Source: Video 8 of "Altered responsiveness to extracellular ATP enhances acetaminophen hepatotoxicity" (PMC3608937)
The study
The authors ask whether ATP outside cells plays a part in liver injury caused by an overdose of acetaminophen (APAP). They use mice, the human liver line HepG2 and primary mouse hepatocytes, and test how liver cells respond to added ATP.

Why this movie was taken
It is one of several calcium recordings of primary mouse hepatocytes, made with and without APAP. Here the cells, isolated from mouse liver and plated on collagen-coated glass coverslips, were incubated with 20 mM APAP for 6 h, then loaded with the calcium dye Fluo-4 AM (4 µM; brighter when calcium rises) and kept in a Hepes-buffered solution. ATP (10 µM) was used as the stimulus; the moment it is added is not marked. Single panel, time-lapse confocal microscopy, nuclear and cytosolic signal. Fluorescence is shown in a rainbow palette, by the usual convention blue for low and red for high. The frame interval and scale are not given for this movie, and no clock or scale bar is printed.

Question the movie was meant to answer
How does the calcium signal in individual APAP-treated hepatocytes change over time when ATP is given?

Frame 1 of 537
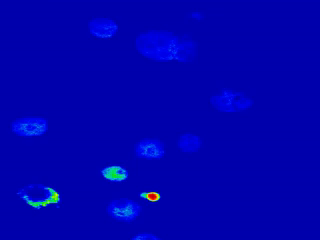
These are primary mouse hepatocytes after six hours in 20 mM APAP, and most still hold low resting calcium: Fluo-4 is dim in the majority of the roughly dozen scattered cells. Hepatocytes normally keep cytosolic calcium near 100 nM by pumping it into the ER and out across the plasma membrane. Extracellular ATP, a danger signal leaked by damaged cells, acts on P2Y receptors, which release ER calcium through IP3, and on P2X channels, which admit it from outside. APAP adds stress: in other work, its metabolite NAPQI depletes glutathione and injures mitochondria, which could weaken the pumps. The experiment asks how each stressed cell answers 10 µM ATP; nothing in this frame shows whether it has been added.

The cells already differ. Several quiet ones have a grainy, brighter zone around a darker centre, probably dye in cytoplasm or organelles around the nucleus. One compact cell is moderately bright, another carries a clumpy rim of signal around a large dark interior, and a very small body with a side bulge is at the top of the scale. The last is probably a shrunken, dying cell or fragment with failed calcium control, although Fluo-4 brightness also rises with dye loading, so one frame cannot establish this.

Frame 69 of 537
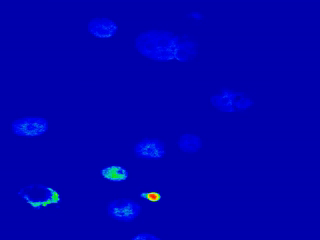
Most of the hepatocytes hold their calcium steady through this interval, with no rise, spike or wave in any cell. The dim cells keep the same low, grainy Fluo-4 signal. IP3-driven release would normally lift the signal across the whole cytoplasm, so either ATP has not yet arrived or these cells are not answering it. A baseline before stimulation is the simpler guess. The steadiness also suggests that APAP stress alone is not setting off calcium oscillations in these cells, at least over this stretch.

The one clear trend is a slow fade in the cell with the clumpy rim: its brightest patches weaken gradually while the pattern stays put. The tiny bright body loses a little at its core too. Bleaching probably contributes, but the moderately bright compact cell changes less, so dye leaking through damaged membranes or a real fall in local calcium is also possible. Neither pattern looks like a receptor response.

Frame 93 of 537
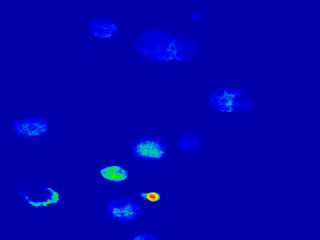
Three hepatocytes now raise their calcium almost together, after holding steady through most of this interval, so ATP has probably just reached them. The central cell leads, with a slight increase from about frame 86 that is clear by frame 88, then brightens sharply to more than twice its resting signal by frame 93, Fluo-4 filling the formerly dark middle. The larger lobe of the two-lobed cell follows from about frame 91, and the compact cell begins to brighten by frame 93. These cells do not touch, so a shared stimulus in the bath explains the timing better than calcium passing through gap junctions. A rise across the cell body fits IP3-driven release from the ER through P2Y receptors, but P2X entry could contribute.

The response is uneven. The small round cell beside the central responder stays dim, as does the smaller lobe of the pair, which may be a separate cell or a bleb. The rimmed cell and tiny bright body show no rise. Differences in receptors, ER stores or APAP damage could explain this, or some cells may simply respond later.

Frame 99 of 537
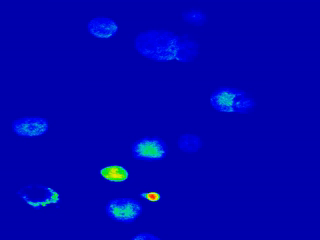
The ATP response, if that is the trigger, is spreading to most hepatocytes, each with its own delay. The cell below the tiny bright body begins to brighten by frame 96 and roughly doubles its signal by frame 98, and the faint cell farthest from it gains proportionally even more. The upper round cell, the oval cell and the larger member of the upper pair also start a smaller rise between frames 96 and 98. In other hepatocyte studies, such delays vary with receptor number and with how readily IP3 opens the ER stores, which probably explains the staggered start better than distance.

The early responders climb at different rates. The compact cell goes highest, jumping by frame 96 and then nearly levelling, and calcium fills its remaining dim pocket, either as a release wave crosses the cytoplasm or as calcium diffuses into the nucleus. The central cell rises more slowly.

The smaller lobe of the pair, dim earlier, now brightens modestly after its partner, so it was late rather than unresponsive. The small round cell stays at baseline, and the rimmed cell and bright body show no rise. No responder has begun to recover.

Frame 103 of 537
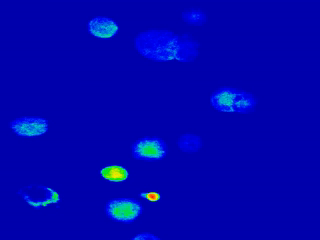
Three further hepatocytes, the upper round cell, the oval one well away from it and the larger member of the upper pair, now build on the small rise they had begun, so the response reaches nearly every cell across the field, most of them without contact. This strengthens the case for ATP in the bath over cell-to-cell spread. In the round cell, Fluo-4 is strongest along one side and the lower margin, and the interior then brightens too. That order fits release or entry near the cell edge followed by inward spread, though the same regions were already brighter at rest, so uneven dye or organelles could look similar. The oval cell gradually loses its darker centre, probably as calcium reaches the nuclear region.

The upper pair responds more weakly: its larger member reaches about 1.4 times its resting signal and is still climbing, with Fluo-4 strongest where the two meet. Among earlier responders, the smaller lobe of the two-lobed cell keeps catching up while its partner levels off. The cell below the tiny bright body still climbs, but the compact and central cells barely gain, suggesting that release or entry is nearing balance with pumping. The small round cell and rimmed cell remain unresponsive.

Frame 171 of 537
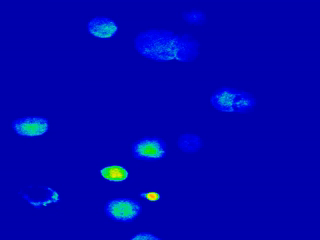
The responding hepatocytes now hold their calcium high instead of returning it to rest, a plateau lasting several times longer than the rise. The compact and central cells stay near their peaks without spikes. ER release alone is usually brief, and in other cells the plateau is lost when outside calcium is removed (PMC3716919), so entry through P2X or store-operated channels probably sustains the signal; pumps weakened by APAP could do the same. This recording alone cannot separate the two.

Late responders finish their climb: the oval cell brightens until about frame 114, strongest in its middle, then levels off, the cell cut off at the bottom edge joins over the same stretch, and the upper pair reaches its own weak plateau by about frame 125. The two-lobed cell, the faint cell and the upper round cell give back roughly a fifth to a quarter of their rise by frame 168, and the cell below the tiny bright body somewhat less. Because the central and oval cells barely decline, bleaching alone is a poor explanation and partial recovery is likely in these cells.

The rimmed cell and tiny body keep fading without answering, more consistent with bleaching or dye loss than receptor-driven recovery. The small round cell gains about 15% over this long stretch, too slow and small to count as a clear response.

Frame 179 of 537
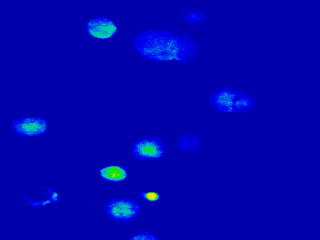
The responding hepatocytes probably keep their raised calcium, although Fluo-4 falls quickly in most of them from about frame 173. By frame 179 the oval, compact and central cells and the cell below the tiny bright body have each lost roughly 20 to 30% of their signal, the compact cell's brightest core shrinking visibly. The rimmed cell, which never answered, loses about a third, the tiny body and the small round cell dim as well, and the central and compact cells shift in the same direction by a small amount. A change in focus therefore explains most of the fall; pumping outpacing entry could add to it, but could not dim the cells that never responded.

The upper round hepatocyte goes the other way: its Fluo-4 signal rises by more than a quarter and spreads through more of the cell body, reversing its earlier dimming. That could be renewed ER release or entry, since isolated hepatocytes can oscillate independently, but the same focus change could also have brought more of this cell into the optical section. One rise is not an oscillation.

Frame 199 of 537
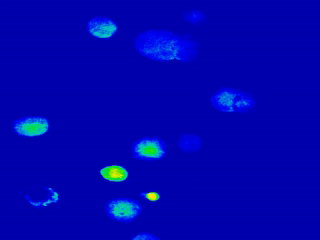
The responding hepatocytes probably keep their calcium plateau through this interval, and much of the apparent dip and recovery comes from where the optical section cuts them. The oval, compact and central cells and the cell below the tiny bright body dim until about frame 189, then brighten abruptly between frames 192 and 196, with most of the gain arriving in a single image. The rimmed cell, which never answered ATP, brightens in the same step and its clumps sharpen, while the cells shift slightly back together. The small round cell, also without a clear response, sinks below its resting signal during the dip and returns with the rest, which real calcium recovery in the responders would not explain. A focus change explains this better than synchronized calcium release. A second stimulus is less likely, though a real rise could be hidden within the jump, especially in the oval cell, which gains most.

The upper round hepatocyte instead dims modestly as the others brighten, mirroring its earlier rise. This makes the renewed release or entry I suggested there less likely. The two-lobed cell dips and returns mildly with the lower cells, and the large upper pair changes little. No cell shows a convincing oscillation or return to resting calcium.

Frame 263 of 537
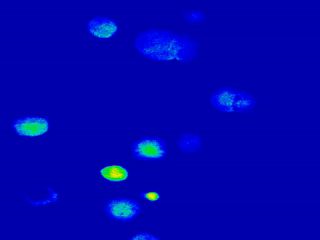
The responding hepatocytes hold their calcium plateau through almost the whole interval. Fluo-4 in the compact and central cells barely changes and the oval cell drifts only mildly up and back, with no spikes and no slide toward rest, so entry and pumping are probably near balance. The cell below the tiny bright body climbs by about a quarter, back toward its first plateau; slow drift of its focus or a modest real rise could do this. A plateau this steady, now lasting well over 100 frames, also argues against strong bleaching. Continued P2 receptor activation or pumps weakened by APAP could each sustain it.

The last image breaks the pattern, but only in the group around the tiny body. At frame 263 the rimmed cell loses more than half its signal at once, the cell below the tiny body about 30%, and the tiny body and the cell cut off at the edge 10 to 15%, while the compact, central and oval cells just above them do not change. Sudden dye loss through a failing membrane could explain one cell, but not four separate ones, responders and non-responders, in one image. A focus jump partway through a line-by-line scan is more likely. The small round cell still gives no clear response.

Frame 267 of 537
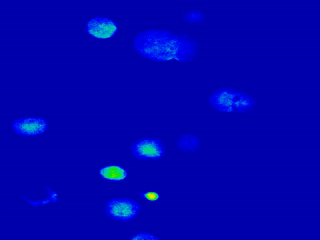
The responding hepatocytes probably still hold their calcium plateau, even though Fluo-4 drops sharply in the oval, compact and central cells in the image right after the lower cells fell, and then nearly levels off. The oval cell loses about half its signal and its outline shrinks, while the upper round cell gains about a fifth and the cells shift slightly together. The small round cell, which never clearly answered ATP, loses about a quarter and drops below its resting signal in the same image. This reverses the step around frames 192 to 196 and repeats the opposite behaviour of the upper round cell, as expected if the optical section now cuts each cell at a different height. The rimmed cell's recent fade fits the same focus change, caught partway through the scan, making membrane failure less likely.

ATP washout or a switch to faster pumping could also lower calcium in several cells at once, but neither readily explains the shrinking outline, the loss in the small round cell or the upper round cell's gain. A smaller real decline could be hidden in the step. The responders remain above their pre-stimulus signal.

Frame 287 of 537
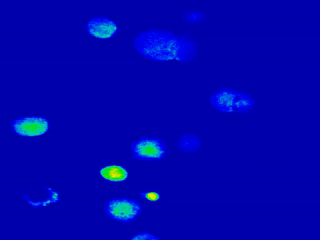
The responding hepatocytes are still on their calcium plateau, and the recent drop now looks even less like recovery. Fluo-4 stays nearly level in the compact and central cells and the cell below the tiny bright body until about frame 284, then all three and the oval cell brighten together by frame 287. The oval cell gains most and its outline widens again. The never-responding rimmed cell brightens in the same step, its clumps sharpening, while the upper round cell dims slightly, so the optical section has most likely returned to its earlier height. A second ATP pulse would not readily explain this pattern, although a small real rise could be hidden in the step.

The rimmed cell's recovered signal shows that it had kept its dye, which argues strongly against membrane failure as the cause of its late fade. The two-lobed cell and large upper pair barely change, and the small round cell still gives no clear response. No hepatocyte oscillates or returns to rest, consistent with calcium entry and pumping remaining near balance.

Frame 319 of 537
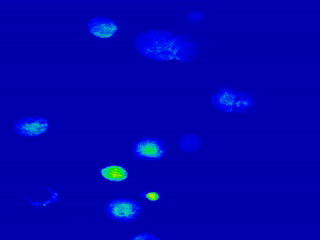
The responding hepatocytes hold their calcium plateau through most of this interval, and the late dip is probably another focus change, not recovery. Fluo-4 stays nearly level in the compact, central and oval cells until about frame 311, while the cell below the tiny bright body gains about a fifth, back toward its first plateau. From frame 313 the signal falls image by image. By frame 319 the oval cell has lost more than half, the cell below the tiny bright body about a third, the compact cell about a quarter and the central cell somewhat less. The rimmed cell, which never answered ATP, loses more than half in the same frames, and the tiny body and small round cell dim too, so a shared optical cause fits best.

The upper round hepatocyte brightens only briefly at frame 313 and then dims by about a tenth, as do the two-lobed cell and the upper pair, so the opposite behaviour that supported the earlier focus readings is missing. A modest real fall in calcium, as pumping outpaces entry, is therefore harder to exclude. The brightest responders remain well above their starting signal and none oscillates.

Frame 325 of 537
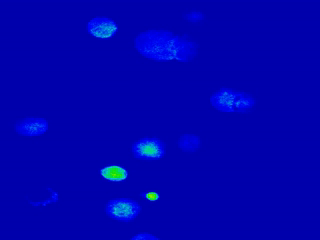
The dip deepens without a pause, and it now goes too far in some cells to be read as calcium returning to rest. By frame 325 the oval cell has halved again to a faint, grainy centre, dimmer than before ATP. A hepatocyte recovering from ATP should settle at its resting signal, not sink beneath it. The small round cell, which never clearly answered, also falls below its resting signal. The rimmed cell and the tiny body fade over the same frames, so a progressive focus change remains the best shared explanation.

The compact and central cells and the cell below the tiny bright body lose about a fifth each but stay above their starting level. The upper round hepatocyte, the two-lobed cell and the large upper pair dim only slightly. Some real recovery, with pumping outpacing entry, could be hidden within the fall; if the lost signal returns in step with the rimmed and small round cells, that would favour focus.

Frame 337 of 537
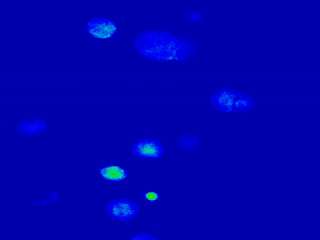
The lower group of hepatocytes loses more Fluo-4 signal, and the depth of the loss shows that it is not a simple return to resting calcium. The oval cell loses its grainy centre between frames 325 and 329 and then stays faint, at less than half its signal before ATP. The small round cell, which never clearly answered, sinks to about two thirds of its resting signal. The compact cell and the cell below the tiny bright body fall back to about where they started, and the central cell to roughly one and a half times its resting level.

The rimmed cell, which never answered ATP, fades to a few faint clumps, and the tiny body dims too. A further focus shift, moving the optical section away from the bulk of these cells, explains a fall below rest in responders and non-responders alike. Pumping outpacing entry could add to it, but calcium in these cells cannot be judged while they are so far from their earlier section. The upper round cell, two-lobed cell and large upper pair hold nearly steady above their resting signal, so no full recovery is shared by all responders.

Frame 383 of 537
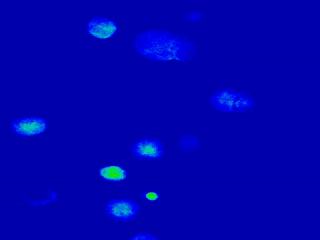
The oval hepatocyte has probably kept much of its raised calcium, because its Fluo-4 signal climbs back out of a level far below rest without any new stimulus marked. It is faintest around frame 340, regains a grainy centre by frame 360, then brightens steadily to frame 383, almost four times its minimum, as its outline widens. The other lower cells reach their minimum later: the compact cell's core, the central cell and the cell below the tiny bright body all dip until about frames 350 to 355 and then refill. The rimmed cell, which never answered ATP, regains a longer stretch of its rim, and the small round cell recovers part of its loss, so the return in step that I said would favour focus has appeared. Real recovery as the cause of the oval cell's fall now looks unlikely.

The match is not complete: the rimmed cell remains very faint, and the oval cell gains far more and earlier. A real calcium rise through renewed release or entry could add to its signal, though it has also gained most in earlier focus steps. The upper round cell gains about a sixth, and the two-lobed cell and large upper pair gain slightly.

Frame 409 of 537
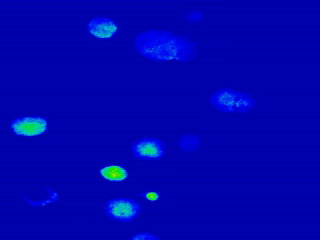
The responding hepatocytes still carry raised calcium more than 300 frames after the ATP response began, and part of the Fluo-4 signal lost after about frame 311 has now returned. The cells brighten slowly until frame 393, then the oval cell gains about half by frame 396 and stays level, with smaller steps in the compact cell, the central cell and the cell below the tiny bright body. The rimmed cell, which never answered ATP, regains its arc and clumps in the same step, and the small round cell brightens too, so a focus change again explains the jump better than renewed release.

The return differs between cells. The oval cell is back near its earlier plateau, but the compact and central cells regain only about three quarters of their signal before the dip, the cell below the tiny bright body about two thirds, and the rimmed cell less than half. They are still brightening at frame 409, as is the small round cell, so the section has probably not fully returned, although some real decline cannot be excluded. Calcium entry probably still balances pumping in the oval cell, through lasting P2 receptor activity or APAP-weakened pumps. The two-lobed cell, the upper round cell and the large upper pair hold nearly steady.

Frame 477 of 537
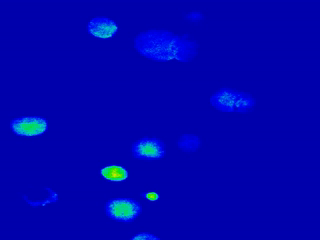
The responding hepatocytes hold raised calcium through another long stretch, and the lower cells probably continue their slow return toward the earlier plateau. The cell below the tiny bright body gains Fluo-4 signal throughout, by about a third between frames 409 and 477, until its brighter middle is broader and more even. The neighbour cut off at the bottom edge gains about as much in proportion, and the compact cell's core strengthens until about frame 432, then levels off. The oval and central cells stay nearly level.

This gain is gradual, unlike the abrupt steps, and the rimmed cell does not share it, staying flat. Even so, it continues the climb out of the last dip, and the cell below the tiny body is still under its own first plateau. The small round cell, which never clearly answered ATP, brightens slowly over the same frames, still below its resting signal. Slow return of focus is therefore the likelier cause, with a real rise, as entry edges ahead of pumps perhaps weakened by APAP, as the alternative. The upper round cell hardly changes, and no cell spikes or recovers.

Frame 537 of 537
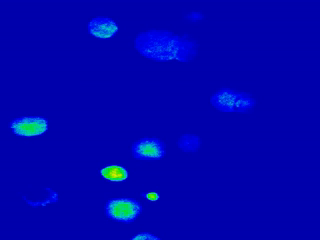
The responding hepatocytes end the recording with calcium still raised, more than 400 frames after the response began. Fluo-4 in the oval, central and compact cells rises slightly, by less than a tenth. The cell below the tiny bright body keeps climbing, by about a fifth, and by frame 537 it is back at its first plateau; the cell cut off at the bottom edge does much the same and levels off after frame 500. Ending at the old plateau rather than above it fits a return of focus better than a new calcium rise. The small round cell likewise ends at its resting signal, as expected for a cell that never clearly answered. The rimmed cell keeps its faint arc and clumps, so no abrupt focus step confuses this stretch.

Hepatocytes in other work often answer ATP with calcium oscillations, but no such spiking was evident here. ATP remaining in the bath could keep P2 receptors active, though surface enzymes usually degrade it; lasting store-operated entry or APAP-weakened pumps are alternatives. Choosing between them would need ATP washout, calcium removal and channel blockers, with untreated cells for comparison. Sensitivity to ATP remains uneven among these stressed cells.

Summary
Hepatocytes keep resting calcium low by pumping it into the ER and out of the cell. Extracellular ATP can raise it through P2Y receptors, which release ER stores via IP3, and through P2X channels, which admit calcium. Here, APAP-treated hepatocytes stayed quiet until about frame 86, so APAP alone set off no visible oscillations. Nearly all then brightened in Fluo-4 with individual delays: the central cell first, the compact and two-lobed cells by frames 93 to 96, the faint cell and the cell below the tiny bright body by 98, the upper round cell and weakly responding upper pair by about 101, and the oval cell climbing until about 114. ATP in the bath is the likely trigger.

Most responders held raised calcium to frame 537, without spiking, suggesting that entry balanced pumping. The two-lobed and faint cells declined most steadily. Abrupt shared steps (frames 192–196, 263–266 and 284–286) and the deep dip from 313 to about 396 also involved the non-responding rimmed and small round cells. In that dip the oval and small round cells fell below their resting signal, so focus changes explain most of it.

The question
The movie answers the question partly. Most hepatocytes showed one staggered rise (frames 86 to 114, compare frames 80 and 120), followed by a prolonged elevation. About 150 frames later (frame 258), before the next large focus step, the compact, central and oval cells kept roughly 90% or more of their rise, the upper round cell about three quarters and the two-lobed and faint cells about 60%. The small round cell gave no clear response, and the rimmed cell and tiny body mainly faded.

The paper's recording titled control primary hepatocytes (Additional file 8) differs: over a similar number of frames, most of its cells fell back to, or nearly to, the signal they had just before ATP. This suggests that APAP prolongs the signal, as does the title of another recording (Additional file 9), where the rise fades only slowly. The comparison is limited: few cells, unknown frame intervals, dye fading in the control, and a control caption that itself mentions APAP. Unmarked ATP addition, focus changes, a single-wavelength dye and brightness read from a colour scale limit timing and size here.

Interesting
1. Before any large focus step, the two-lobed, faint and upper round cells had already lost a fifth to a quarter of their rise by frame 168, while the central and oval cells lost almost none. Their calcium entry or pumping may differ. I am fairly sure of the difference, less of its cause. A ratiometric dye with z-stacks, calcium-free buffer, ATP washout and P2X or store-operated channel blockers would test this.

2. The small round cell kept its dim signal but gained only about 15%, slowly, after its neighbours responded. It may lack receptors, releasable ER calcium or adequate dye. I am fairly sure it had no sharp response, not of the reason; the slow gain could be weak calcium entry or drift. Ionomycin would check the dye, thapsigargin the stores and another IP3-linked agonist the receptors, followed by viability and hepatocyte-marker staining.

3. Dark centres filled during the rise: the central cell's by frame 93, with its rise, and the oval cell's gradually between about frames 99 and 120. Calcium may have entered the nucleus, where it could alter transcription. I am moderately sure, since a nuclear position is inferred and the light may come from overlying cytoplasm. A nucleus-targeted calcium sensor with a DNA stain would test it.

